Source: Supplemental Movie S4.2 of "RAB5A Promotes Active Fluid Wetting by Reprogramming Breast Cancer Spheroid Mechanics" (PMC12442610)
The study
The authors seed spheroids of human MCF10.DCIS.com breast carcinoma cells on matrix-coated surfaces, film them going from a 3D aggregate towards a 2D sheet ("wetting"), and test what doxycycline-induced expression of the endosomal protein RAB5A does to their mechanics.

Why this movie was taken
It is part of the traction force measurements. Spheroids sit on fibronectin-coated soft PDMS (15 kPa) with fluorescent beads on its surface; bead displacements from a cell-free reference are converted to stress. No cells are shown, only computed heatmaps. Left column: empty-vector control (EV); right column: RAB5A-expressing. Top row: in-plane traction component t_x; bottom row: t_y. Colour runs from -400 Pa (blue) through 0 (white) to +400 Pa (red); the sign gives direction along that axis. Axes are in µm, field about 320 µm wide, y numbered downwards. Printed clock 0 to 360 min, 37 frames, 10 min apart; the delay between seeding and 0 min is not stated.

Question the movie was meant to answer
Where, how strongly and in which direction do the spheroids pull on the substrate in-plane over time, with and without RAB5A expression?

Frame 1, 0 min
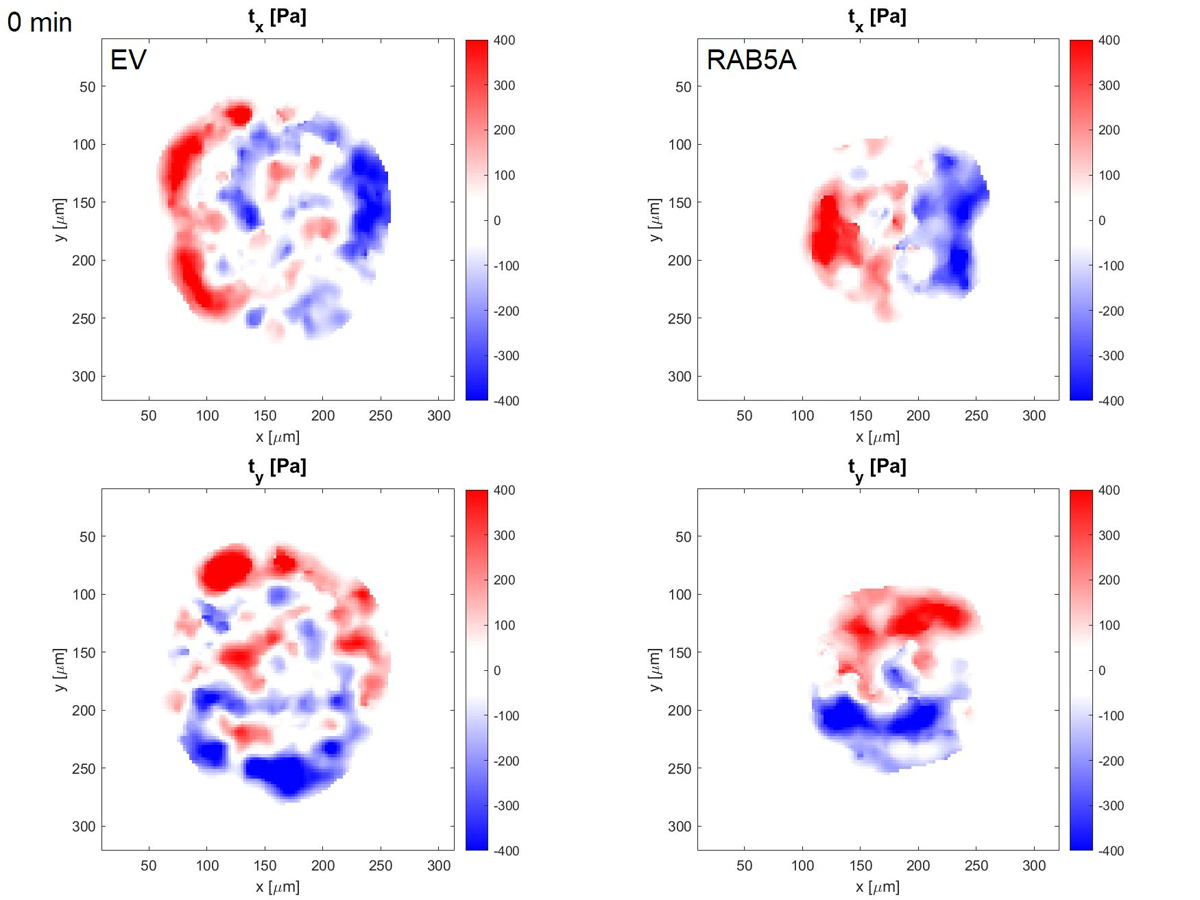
Each spheroid is a ball of carcinoma cells held together by cell-cell junctions and gripping fibronectin through integrin adhesions. Actomyosin contraction is passed through those adhesions to the soft gel, while forces between neighbouring cells balance within the aggregate. In other wetting aggregates, including spheroids of this cell line, spreading depends on the competition between traction on the substrate and contractile tension inside the tissue [PMC11908352]. Rab5 drives early endosome traffic and in other tumour cells promotes integrin trafficking and focal adhesion turnover [PMC5045416], so RAB5A expression could plausibly shift that balance; the maps test whether it changes the pull on the substrate.

At 0 min both spheroids have already attached and are contracting inward: t_x is positive on one flank and negative on the opposite one, and t_y reverses likewise between the two other edges, so every side pulls toward the centre. The control spheroid concentrates its strongest stress in a rim around a footprint roughly 200 by 225 µm, with weaker patches of alternating sign inside, probably local cell groups pulling against each other. The RAB5A spheroid pulls over only about 160 µm each way, though its cells may reach beyond that where traction is too weak to show, and its traction forms broader opposing bands that are as strong inside as at the rim. Both reach the 400 Pa display limit, so peaks cannot be ranked, and one spheroid per condition with unknown starting size does not make the footprint difference a RAB5A effect.

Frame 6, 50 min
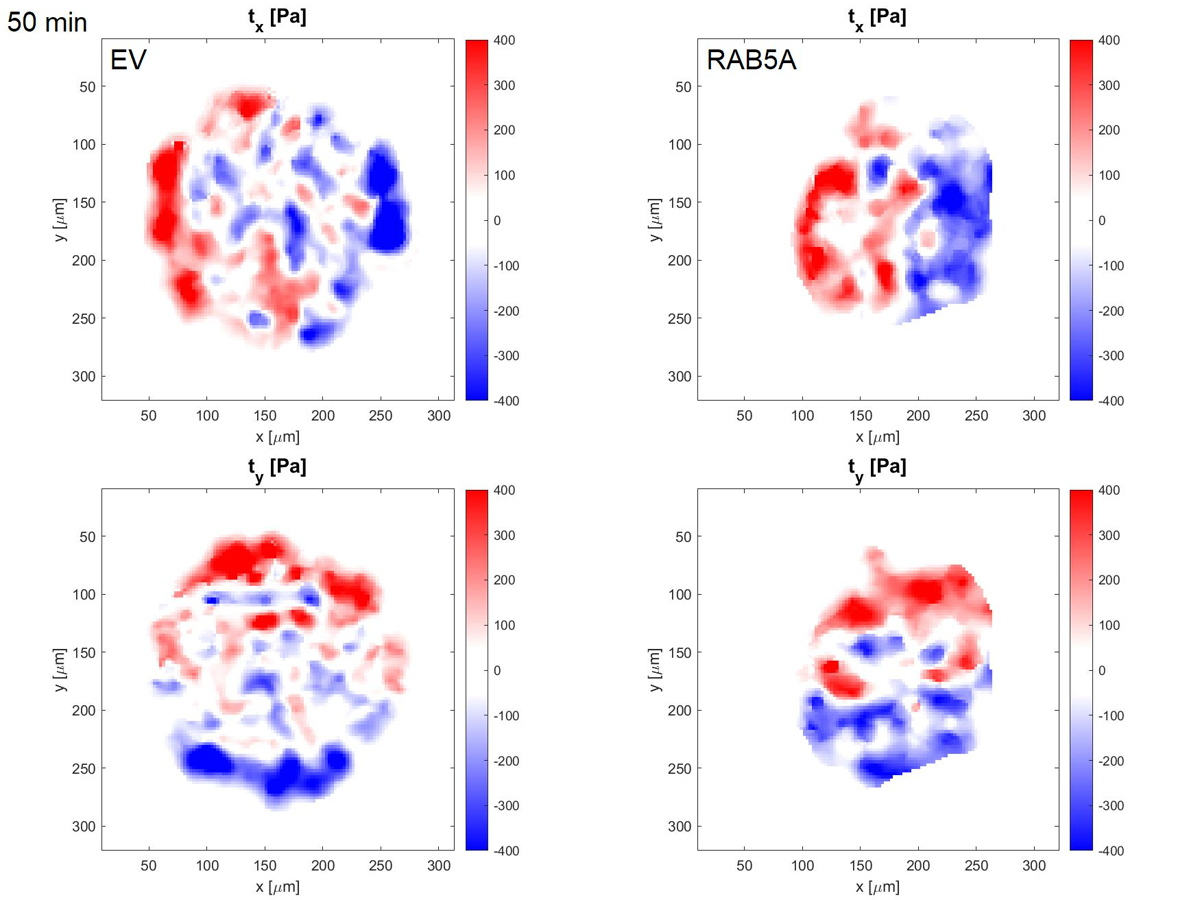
Both spheroids spread while still pulling inward, as expected if rim cells protrude, build new integrin adhesions farther out and contract against them. The control's traction footprint widens from about 200 to 230 µm, and its strongest inward stress moves out with the edge. Inside, the small patches of opposing sign change gradually: most are still recognisable after 10 min but have largely gone after 30 min. Local pulls therefore last a few tens of minutes, probably set by adhesion turnover and shifting contraction.

The RAB5A spheroid gains more relative to its start, its traction-bearing area growing by about a third against a fifth in the control, mostly along y, from about 160 to 205 µm. A narrow extension appears by 20 min and pulls weakly back toward the body, probably a few leading cells. Its once-continuous bands break up: strong t_y shifts toward the edges and mixed-sign patches appear centrally, making it more like the control, although one flank still pulls across a broad area. Straight cut-offs on two sides mark the limit of the analysed region, so its true extent there is uncertain.

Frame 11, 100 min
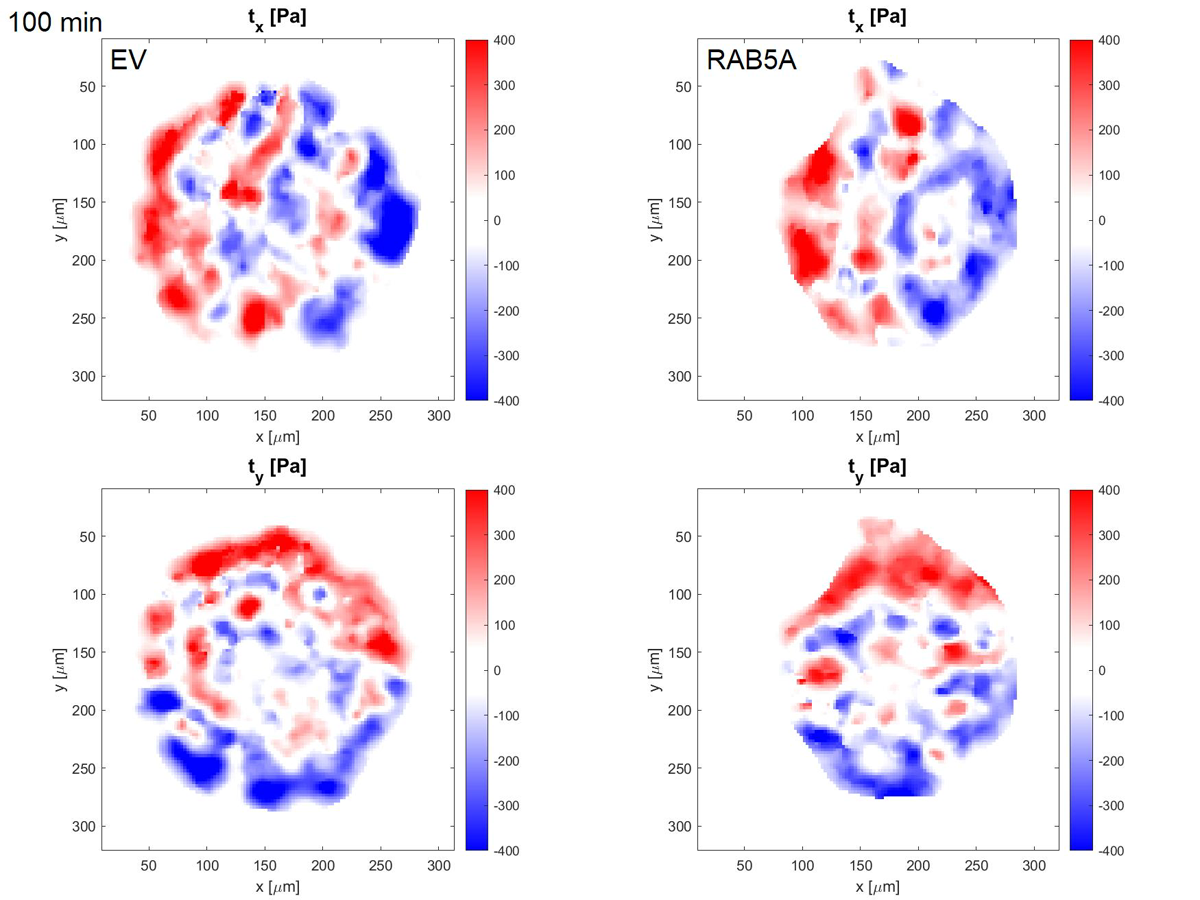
Both spheroids keep spreading under inward tension, and the RAB5A one is now catching up. The control gains only about 20 µm along x and almost nothing along y. One flank pulls at the display limit at nearly the same site throughout, moving out slightly with the edge. Its cells probably hold a lasting cluster of mature adhesions there, unlike the interior, where mixed-sign patches keep reshuffling.

The RAB5A spheroid extends from roughly 170 to 200 µm along x and 205 to 245 µm along y. Its narrow extension broadens from 60 min into a wide cap pulling back toward the body, as if neighbours followed the first cells outward and shared the load. The cap's inward pull remains about 60 µm deep, so cells behind the edge probably contribute. The broad pulling flank becomes patchier by 100 min, with a weak, mixed-sign zone inside it, closer to the control's rim pattern. Straight borders persist and shift outward, so some apparent growth may reflect a redrawn mask.

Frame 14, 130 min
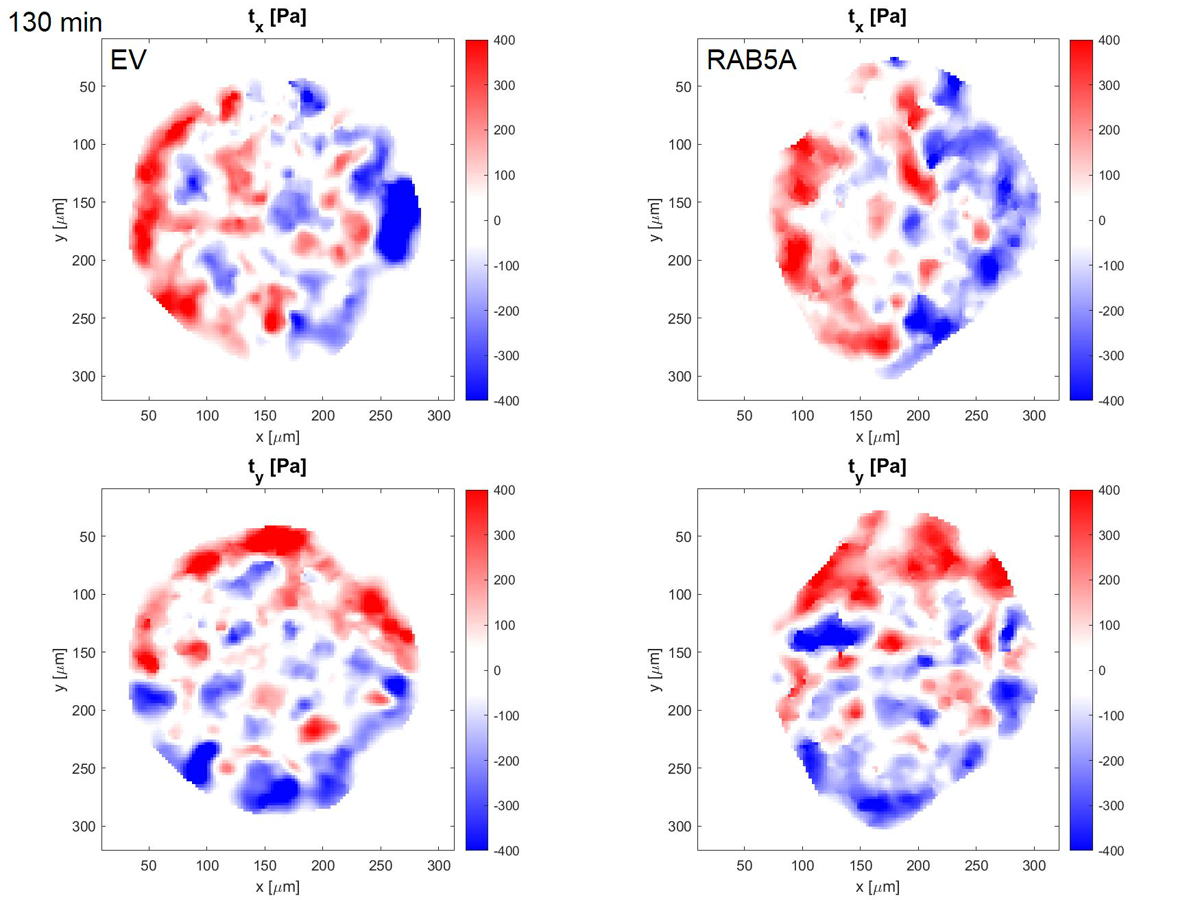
The RAB5A spheroid keeps spreading faster while its force transmission becomes more local. Its traction footprint grows from about 200 to 225 µm along x and from 245 to 275 µm along y, now longer than the control on that axis. The advancing cap divides into separate inward-pulling lobes, probably small groups of edge cells with their own adhesions.

Just behind one lobe, cells build up an opposing pull toward the cap. It strengthens over 20–30 min into a patch about 70 µm wide that reaches the display limit, outlasting the usual interior flicker. The two regions therefore pull toward each other, suggesting that actomyosin tension is increasingly balanced between nearby adhesions rather than across the whole aggregate. At the opposite pole, neighbouring cells likewise pull toward each other along x.

The control barely widens and keeps its rim and strong flank, showing that high traction does not by itself mean fast spreading. A straight cut-off now truncates its map too, so both extents are approximate.

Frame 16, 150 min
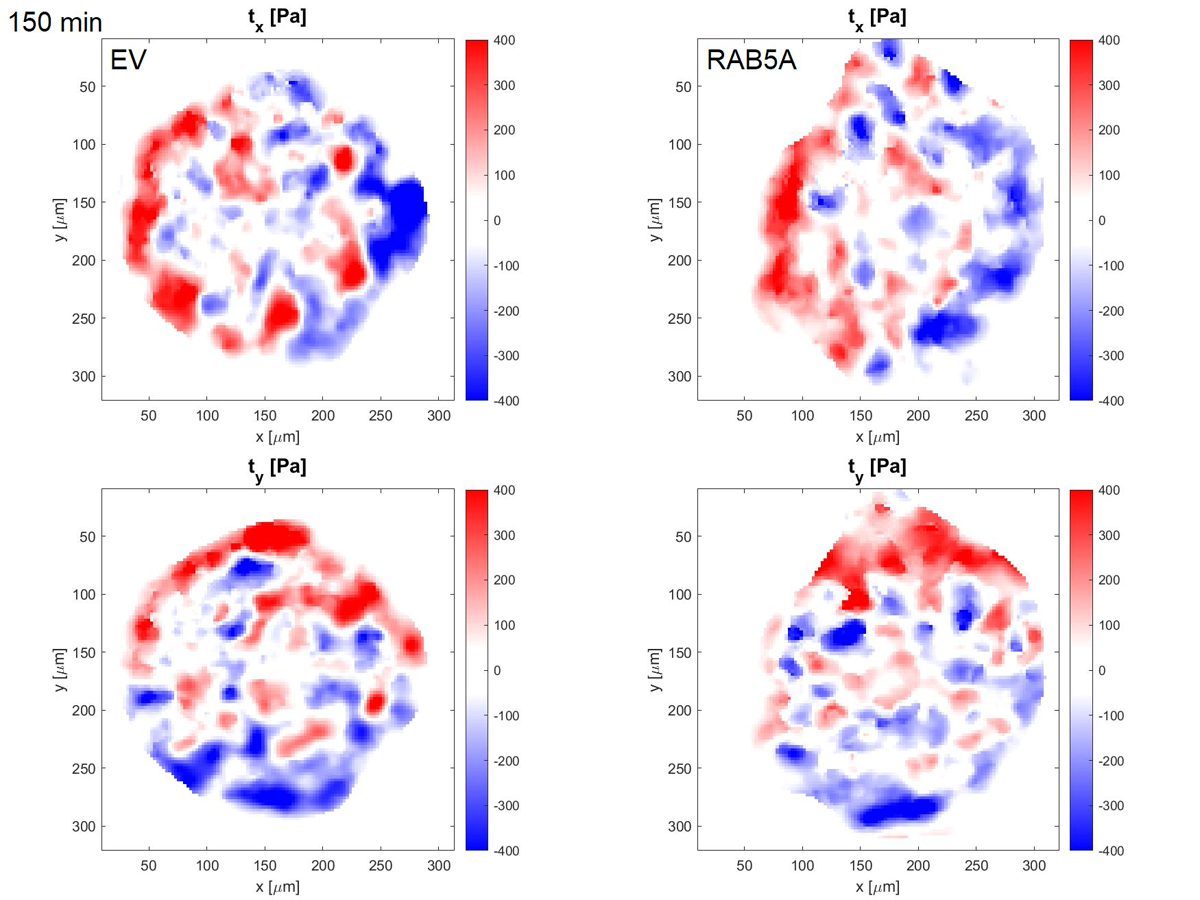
The RAB5A spheroid now spreads its pull over more substrate while that pull gathers at the advancing margin. Its footprint grows from roughly 230 to 250 µm along x and 280 to 295 µm along y, and the cap's tip now touches the field limit. The mapped area grows by about a fifth while mean stress falls from about 185 to 160 Pa, so the summed pull hardly changes. One flank joins into a strong band that moves outward, and t_y at the opposite pole sharpens near the edge. Edge cells are probably renewing adhesions farther out, while the interior largely carries weaker, mixed forces.

The cap's separate lobes merge again into a continuous inward-pulling region, and the opposing patch behind it breaks up and shrinks to about 35 µm. The earlier lobes were therefore transient, and the patch was not a lasting adhesion cluster.

The control widens only slightly and keeps its mean stress, at about 180–185 Pa, and its strong flank extends inward. Just inside that flank, cells strengthen an opposing pull; another pair forms in t_y behind its rim. Local force balancing is therefore not unique to RAB5A expression.

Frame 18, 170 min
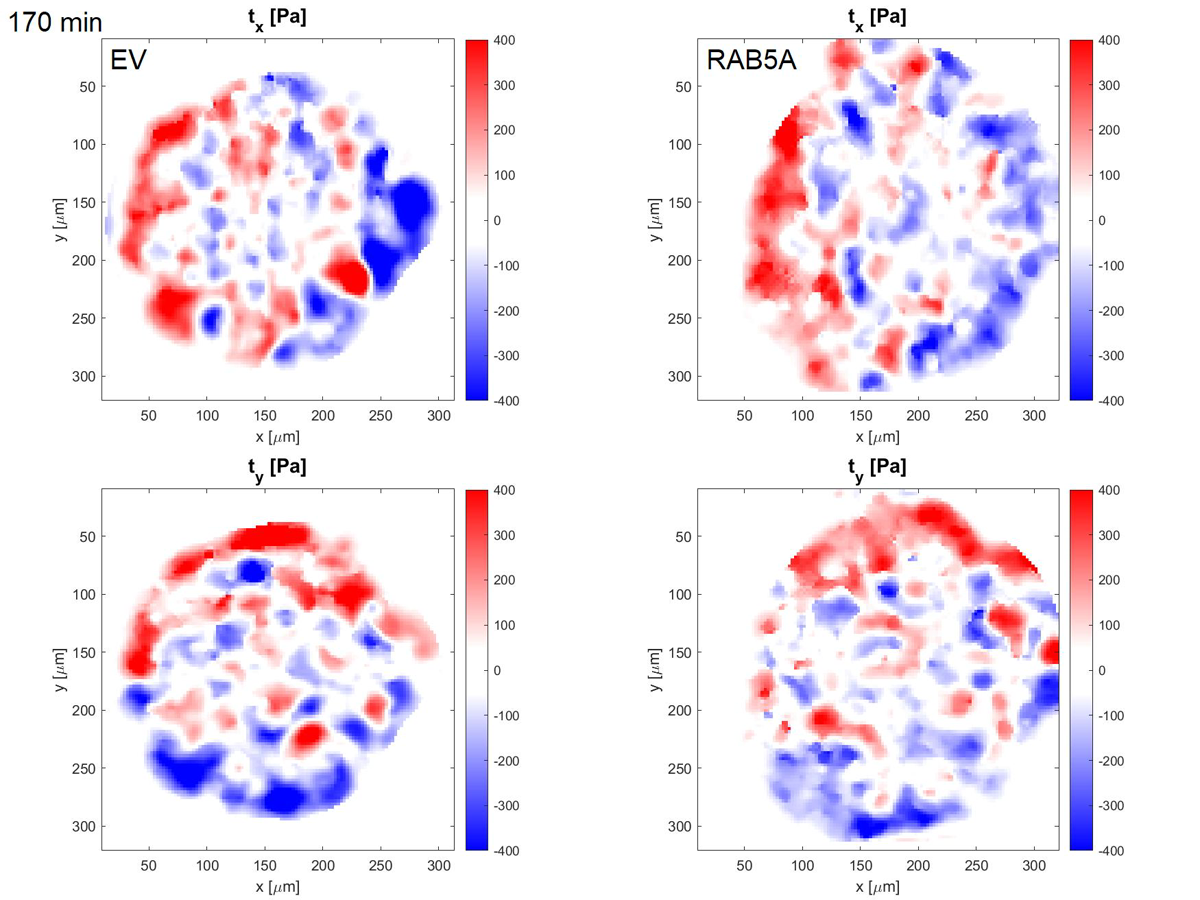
The RAB5A spheroid keeps advancing and now carries more of its inward pull in a thinner band near the margin. In the cap, strong t_y leaves the deeper cells and gathers along one side of the leading edge, while the opposing patch behind it fades to a weak remnant. Near the opposite pole, a compact, near-limit t_x patch breaks into a weaker, longer arc along the rim. Edge cells are probably sharing load over more, newer adhesions as older inner ones disassemble. One flank has also reached the field limit, so its full width, and the opposing t_y pair there, can no longer be judged reliably.

The control extends only about 10 µm at its strong flank, which resolves into two foci at the display limit. Just inside, the opposing t_x patch keeps its site, and its part at the display limit more than doubles in area since 150 min, so cells there probably contract between durable adhesion clusters. The control's interior thus holds at least one pull that grows while others fade.

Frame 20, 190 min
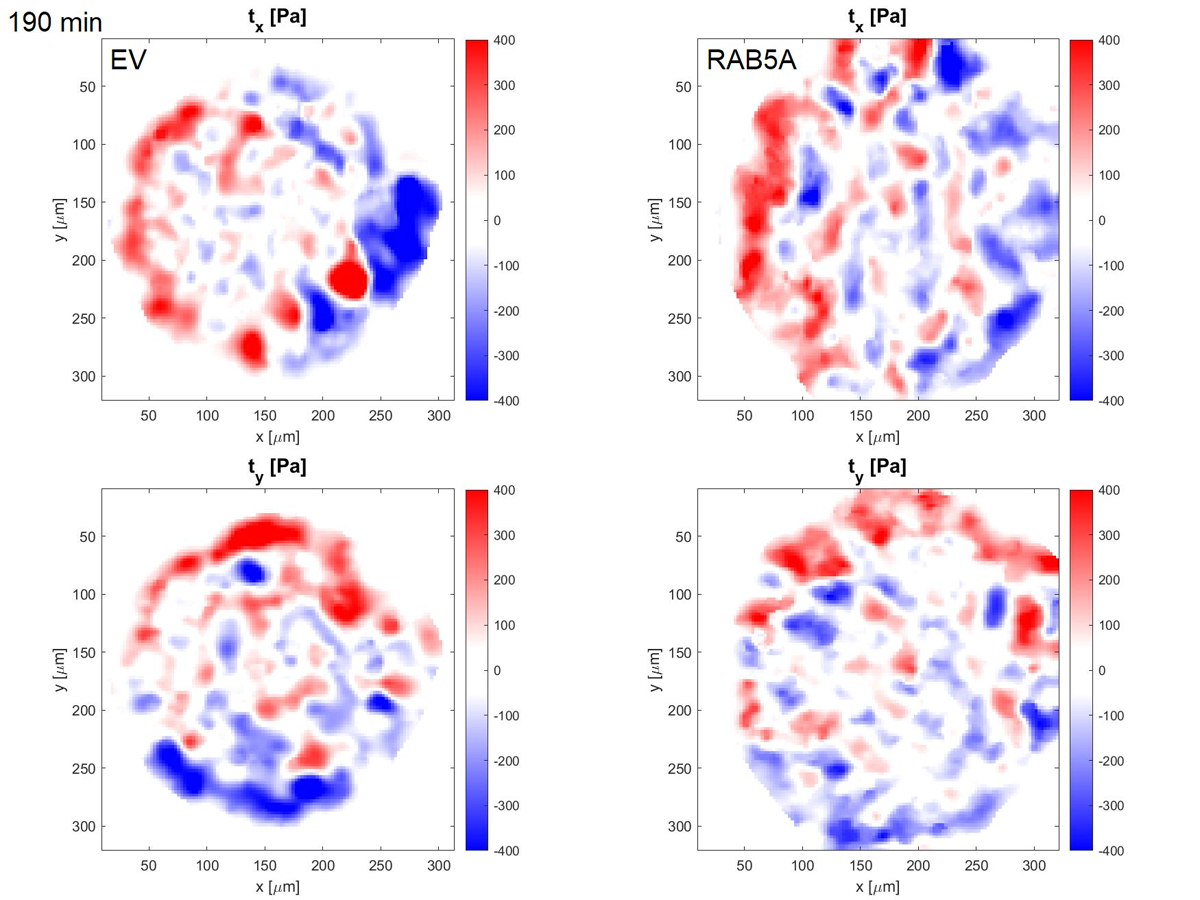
The RAB5A spheroid keeps spreading, and its pull is shared along a longer, mostly less intense margin. One flank advances about 10–15 µm while its t_x band becomes narrower, and the t_y arc at the opposite pole stays at the edge as it moves outward. Across the cap, strong t_y fades as the edge advances, leaving strong pull mainly at its two shoulders, probably because newer edge adhesions bear less load each. At the cap's tip, neighbouring cells increasingly pull toward each other along x, reaching the display limit by 190 min. The map now meets the field limit on three sides, so total spreading and force balance can no longer be judged.

The control barely expands. Its strong flank's two foci fuse, the opposing t_x patch inside holds its place, and t_y at one pole tightens into a continuous rim band. Such lasting sites fit durable adhesions under sustained contraction. Elsewhere its rim weakens, so tension is redistributed rather than uniformly raised.

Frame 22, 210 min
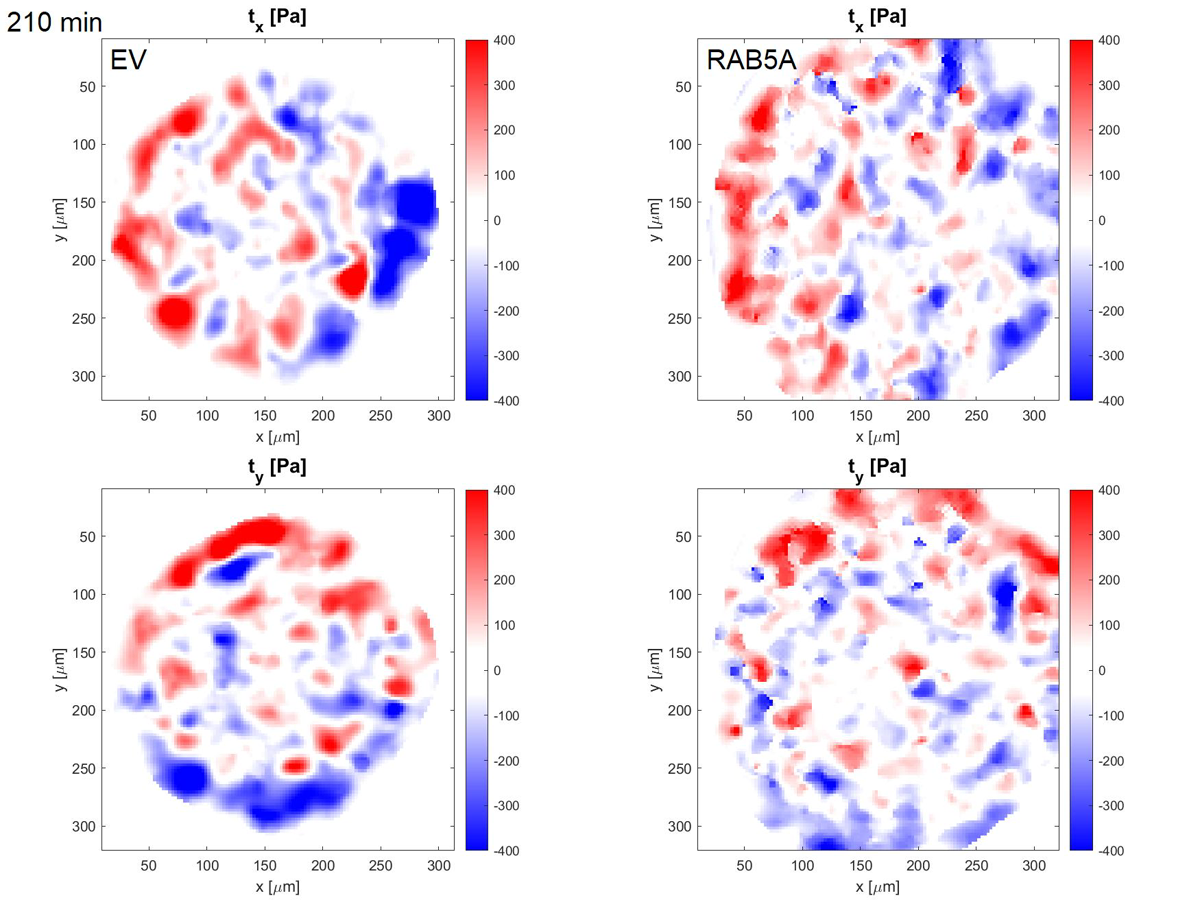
The RAB5A spheroid keeps advancing while its pull breaks into smaller, weaker sites, probably as edge cells replace older adhesions with new ones farther out. Its visible flank moves outward about 10–15 µm, the long t_x band there splits into separate segments, and its mean inward pull drops by about a fifth although the edge is still in view, so the rim itself is now bearing less stress. The strong t_y shoulder of the cap moves outward too. At the cap's tip, the opposing t_x pair loses most of its positive side by 210 min, so that tug-of-war was transient. The jagged, pixel-sized spots that appear from 200 min may be displacement-tracking errors, so not all of the finer patchwork reflects cell-scale forces.

The control's footprint hardly changes, but its cells load a few rim sites more strongly. One site reaches the display limit in both t_x and t_y at 210 min, pulling diagonally inward, as expected where several cells contract against shared adhesions. The strong flank separates into two foci again, and its inner opposing patch shrinks but stays put, while the opposing t_y patch behind another rim widens. Durable sites therefore still vary in load.

